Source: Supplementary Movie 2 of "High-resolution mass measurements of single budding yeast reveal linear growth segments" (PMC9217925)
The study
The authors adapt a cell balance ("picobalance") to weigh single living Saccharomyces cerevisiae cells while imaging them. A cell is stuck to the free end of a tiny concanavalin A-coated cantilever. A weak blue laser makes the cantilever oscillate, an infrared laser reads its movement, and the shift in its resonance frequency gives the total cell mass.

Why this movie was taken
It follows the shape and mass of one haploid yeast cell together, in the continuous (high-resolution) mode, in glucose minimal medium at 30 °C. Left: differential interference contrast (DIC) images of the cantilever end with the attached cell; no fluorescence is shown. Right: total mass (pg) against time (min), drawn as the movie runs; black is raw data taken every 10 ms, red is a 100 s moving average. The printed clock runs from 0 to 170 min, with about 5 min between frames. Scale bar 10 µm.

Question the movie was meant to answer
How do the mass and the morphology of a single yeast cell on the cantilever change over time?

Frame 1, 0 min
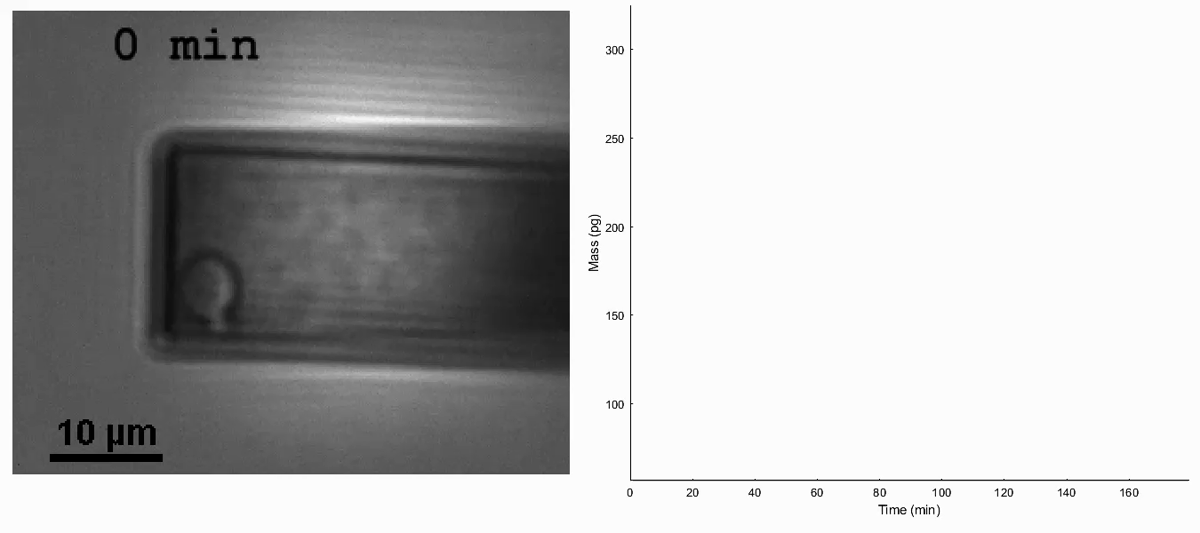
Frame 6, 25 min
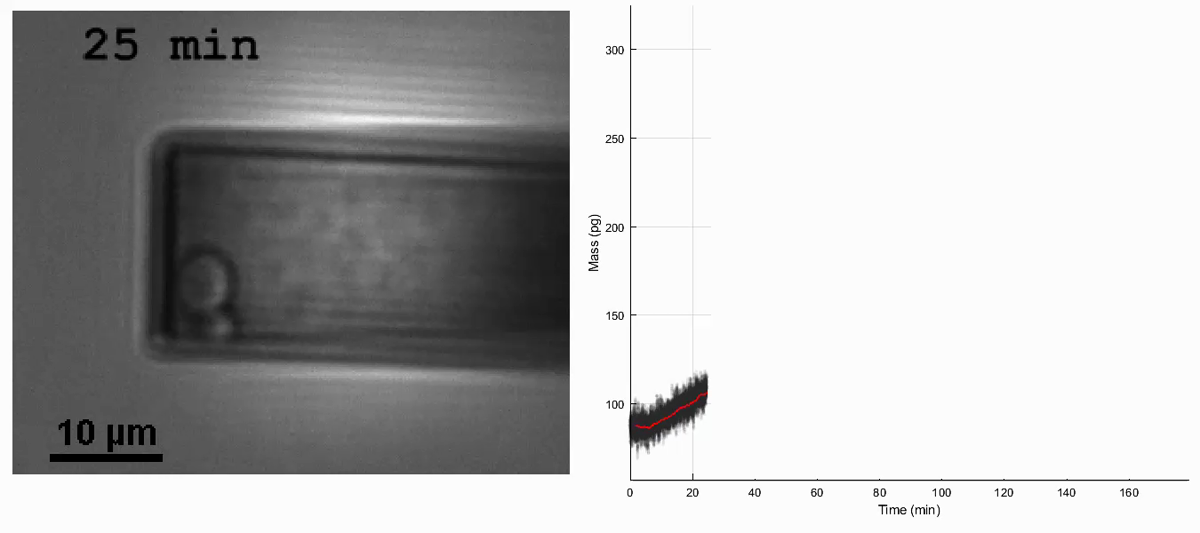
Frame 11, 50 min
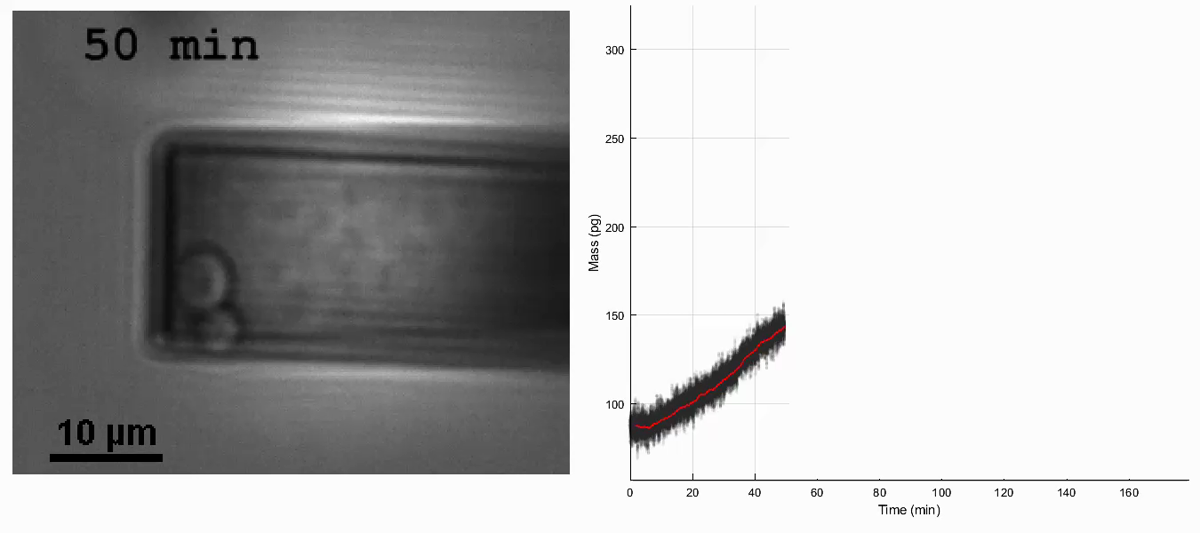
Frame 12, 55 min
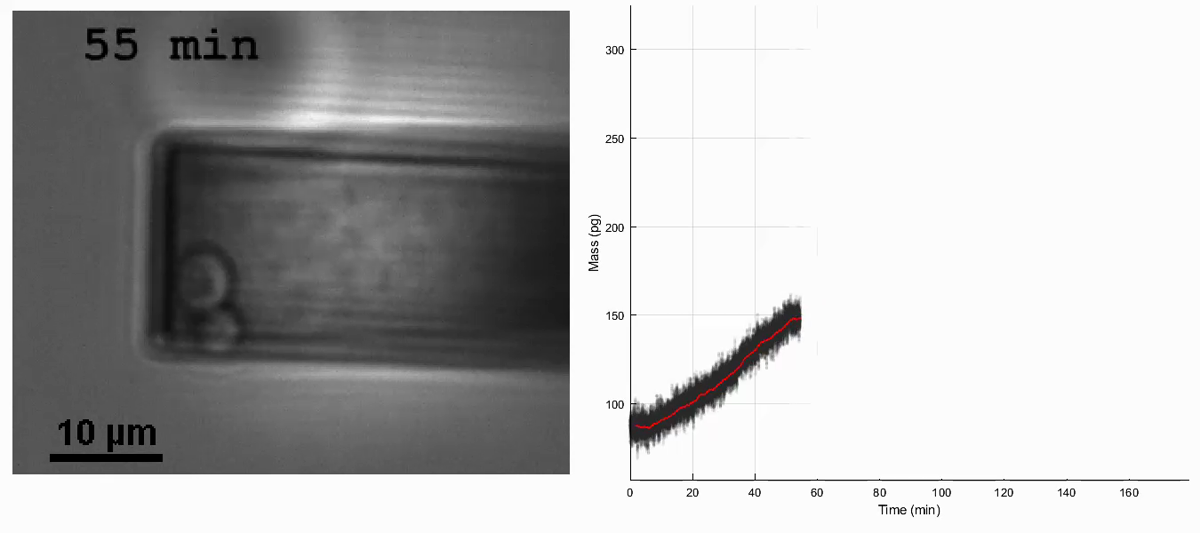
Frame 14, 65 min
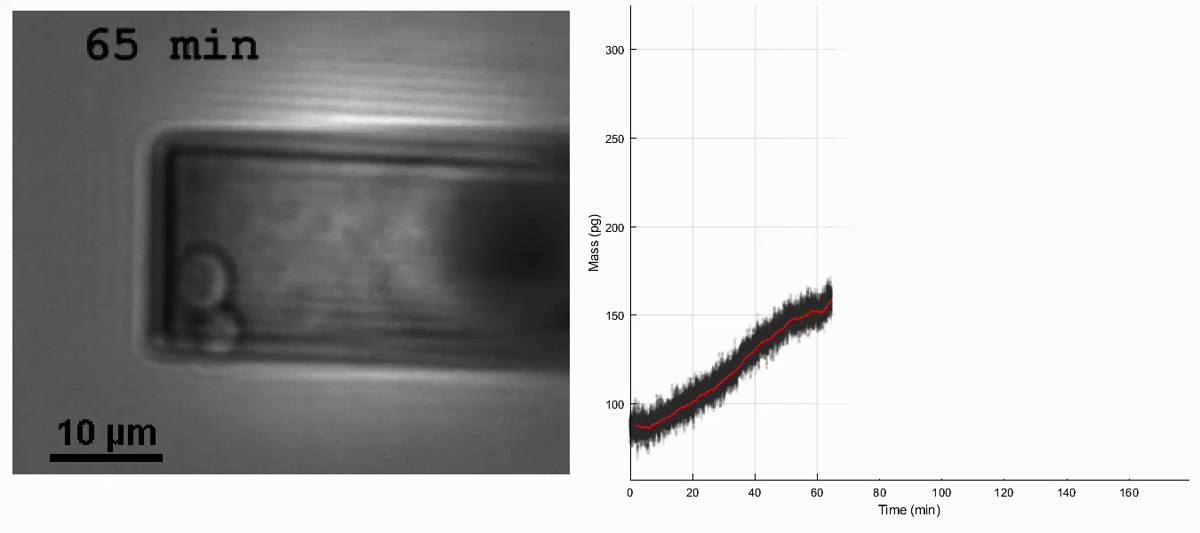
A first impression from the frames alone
Mass rises in near-straight segments joined by fairly sharp rate changes, not as one smooth exponential. Seen: the averaged trace is close to flat until about 6 min, about 1 pg/min to about 35 min, nearly 2 until about 42 min, about 1.3 until about 52 min, then nearly flat for about 10 min. Later it alternates between flat stretches (about 72-83, 90-100 and 120-129 min) and steep ones (about 83-90, 100-118, 129-138 and 145-160 min). Most bends occur within a few minutes and have no matching shape event. Established: exponential growth predicts a smoothly rising slope, whereas stepwise changes in active biosynthetic or transport capacity would give constant-rate segments. Inference: the cell may hold net uptake at discrete set rates and switch between them at cell-cycle or metabolic transitions. After about 70 min the trace sums several cells and is harder to read.

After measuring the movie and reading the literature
Yeast mass gain changes pace, perhaps not abruptly
One budding yeast cell on a tiny scale gains weight at a rate that speeds up and slows down rather than following one exponential, which is already the source paper's headline, while a test for abrupt switches did not support them in this cell.

Two things asked of this finding fail or cannot be tested. The abruptness of the rate changes was tested and not supported. The proposed cause, discrete uptake or synthetic rates switched at cell-cycle transitions, has no marker or flux measurement here.

What is seen, in one cell, is a mass gain that changes pace. Mass is flat for about six minutes with a small bud already present, rises at about 1.1 pg/min, quickens to 1.8, eases to 1.4, slows to 0.6 and quickens again. The slow stretch at 52-62 min is not nearly flat, as the reader wrote.

On the digitised average over the first 67 min, an exponential is worse than segmented fits by 35-44 BIC units. The one non-growing control drifts 2-3 pg in two hours, far less than the changes here; I could not count its breakpoints. Simulated exponential growth with assumed noise gave such misfit above 10 units in 1 of 12 runs at each noise level.

Sharpness is different. Bends rounded over about nine minutes fit as well as sharp ones. The test recognised sharp simulated bends in 10 of 10 runs, by 5.6-42.2 units, whereas the real margin is about 1. The simulation omitted the 100 s averaging and misread some rounded curves as sharp, so this leans towards gradual change without proving it. Smooth simulated curves also broke into about five segments. In favour of segments, six breaks beat the best polynomial by about 10 units.

Elsewhere, 4 of 4 fitted movies (of 5 opened) depart from an exponential, including a raised-laser test and a low-resolution sweep. Rounded bends were preferred, weakly, in 3 of 4; Movie 3 preferred narrow ones.

After about 67 min the bud slides over the lever's edge as the trace spikes, and several cells are summed, so later bends carry little weight. A drifting object overlaps the slow 52-62 min stretch, though other cells slow without it.

The observation is the source paper's headline. Fig. 4a appears to segment this very cell at -0.07, 1.07, 1.69, 1.53, 0.71 and 1.87 pg/min; Supplementary Fig. 2 plots the full trace and Supplementary Fig. 7 fits 19 cells. Related work tests bend width in fission yeast and reports waves of synthesis and signalling in budding yeast. Nothing biological is left as new; only the unresolved choice between sharp and gradual change remains.

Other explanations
1. Gradual modulation of synthesis or bud growth (about 60%). For; published continuous signalling oscillation and two protein-synthesis peaks. Against: polynomials do worse than 6 breaks in this cell, and Movie 3 prefers narrow bends.
2. Instrument drift as sole cause for 0-67 min (under 10%). Against: control trace, which is one non-growing cell and was not fitted for breakpoints, so its breakpoint rate is unknown.
3. Changing position, attachment or mass sensitivity (about 30% that it shapes some bends before 67 min; very likely for the 67-72 min jump). For: bud moves over the edge as the trace spikes; a crude optical reading gives bud/mother volume about 0.3 while mass rises about 0.7-fold. Against: outlines are blurred, so this mismatch may be optical; lever edge moved only about 3 px over the first 67 min.
4. Out-of-focus object passing at about 50-65 min (under 15%, for the 52-62 min bend only). For: overlap in time. Against: similar slow stretches in other cells.
5. Laser stress (under 10%). Against: authors find normal S/G2/M duration at this power. Not tested by me.

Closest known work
Nearest: PMC9217925 (source, opened): same finding and apparently the same cell and rates. Left as new: nothing biological; only a check of bend sharpness on a digitised curve.
PMC1444923 (opened in passages): bilinear versus exponential growth in fission yeast length, with adjustable bend width and AIC/BIC; same statistical question, different species and quantity; says evidence from limited data is not decisive.
PMC9970877 (opened in passages): two biosynthesis peaks in the budding yeast cycle; cites the picobalance paper for a similar non-monotonic S/G2/M growth pattern; no constant-rate segments.
PMC9658999 (opened in passages): TORC1/PKA activity towards ribosome biogenesis oscillates, lowest at budding and late mitosis; signalling, not mass.

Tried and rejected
Exponential, exponential plus constant, line, sigmoid: all worse. Drift alone: too small in the one control. Exponential plus control-like noise: rarely this misfit. Could not run: fits to 10 ms data, breakpoint counting on the control trace, cell-cycle markers, many cells. Bud volume as an independent growth curve: outlines too blurred to time bends, so 'no matching shape event' is untested at 5 min sampling.

